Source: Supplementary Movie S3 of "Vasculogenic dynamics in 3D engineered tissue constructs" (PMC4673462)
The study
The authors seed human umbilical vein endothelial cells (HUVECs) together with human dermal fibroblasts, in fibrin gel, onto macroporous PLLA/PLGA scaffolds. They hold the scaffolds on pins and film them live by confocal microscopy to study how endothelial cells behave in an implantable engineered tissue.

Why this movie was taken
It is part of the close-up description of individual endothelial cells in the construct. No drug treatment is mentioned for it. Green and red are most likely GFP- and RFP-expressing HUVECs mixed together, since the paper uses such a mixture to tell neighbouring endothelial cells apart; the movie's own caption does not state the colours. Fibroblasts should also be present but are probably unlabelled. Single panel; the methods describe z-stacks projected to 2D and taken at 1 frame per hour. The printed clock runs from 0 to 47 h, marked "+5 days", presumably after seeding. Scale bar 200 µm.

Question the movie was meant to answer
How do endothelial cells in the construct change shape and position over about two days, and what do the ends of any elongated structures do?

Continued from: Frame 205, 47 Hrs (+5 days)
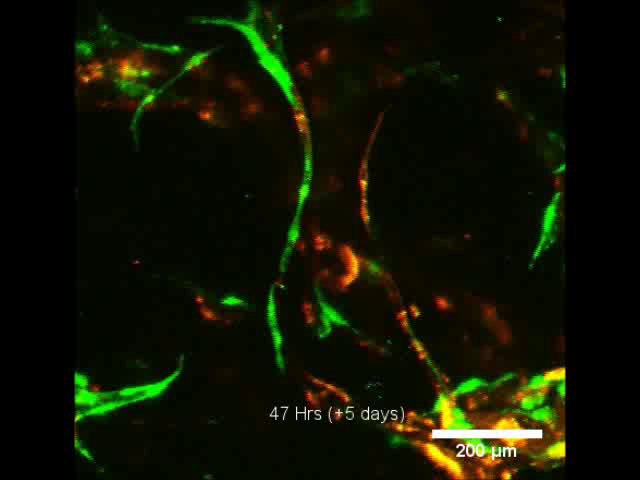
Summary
Endothelial cells in this construct assemble by trial and error: they extend processes through fibrin, grip matrix or neighbours, pull and often let go. Actomyosin and adhesion turnover probably drive this; fibroblast signals presumably support it unseen. Early on, the GFP spindle retracted one process (1-4 h), then moved about 45 µm into the one it kept (by 7 h). A thin bridge across the pore spanned clearly at 7 h and failed by 10 h. From 12 to 18 h, cells from the lower band and the migrated spindle joined through a transient branch that resolved into one cord, still present at 23 h. From 23 h an RFP process, soon joined by GFP ones, grew from the cord's end. Cells of both labels then moved out in file: a leading GFP cell whose body travelled over 300 µm between 35 and 47 h to the upper scaffold cluster, a bright RFP cell behind it that covered nearly 500 µm from 31 to 47 h, and a rear GFP segment. The cord's original base came apart by 41 h, and the rear GFP segment split by 47 h. Crowded bands on the scaffold rearranged but persisted, probably serving as anchorage and cell source.

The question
The movie answers this partly. It clearly shows endothelial cells switching between rounded, bipolar and forked shapes, and moving from tens to hundreds of micrometres (0, 7, 35 and 47 h). Ends extend, fork, retract and reverse; one branch often outlasts the others, and the body follows it (35-47 h). Ends also make contacts that can be lost: the bridge at 7 h is gone by 10 h, while the cord seen at 23 h lasts longer but leaves its base by 41 h. Hourly projections cannot distinguish junctions from overlap, reveal lumens or always separate retraction from lost focus, and some cell identities remain uncertain.

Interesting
First, GFP and RFP cells advance as a train. The RFP cell is not a fixed track: its bright body moves at about 30 µm per hour and, from 43 h, keeps close behind the GFP leader. In aortic sprouts, endothelial cells likewise move cohesively and overtake one another (PMC6594931). I am confident that they move together, less so of what couples them. Blocking VE-cadherin, or removing either cell by laser, would test it.

Second, the isolated club-shaped cell reverses three times (7-12, 19-26 and 27-32 h), whereas the cells in file keep one direction from 26 h. Contact may stabilise polarity. But the club-shaped cell also held its last direction for about 12 h, until it reached the far rim and left view by 40 h, and in aortic sprouts tip cells often turn back when a follower arrives (PMC6594931). Confidence is low; tracking many single and contacting cells, with Rac or Golgi reporters, would test it.

Third, small dark spots lie in the leading body from 33 to 36 h. Recurring over several hours makes noise less likely. They could be vacuoles, which in other 3D cultures fuse to form lumens (PMC7307772), or other unlabelled organelles. Confidence is low; high-resolution z-stacks with fluid-phase dextran and nuclear and podocalyxin labels would distinguish these.

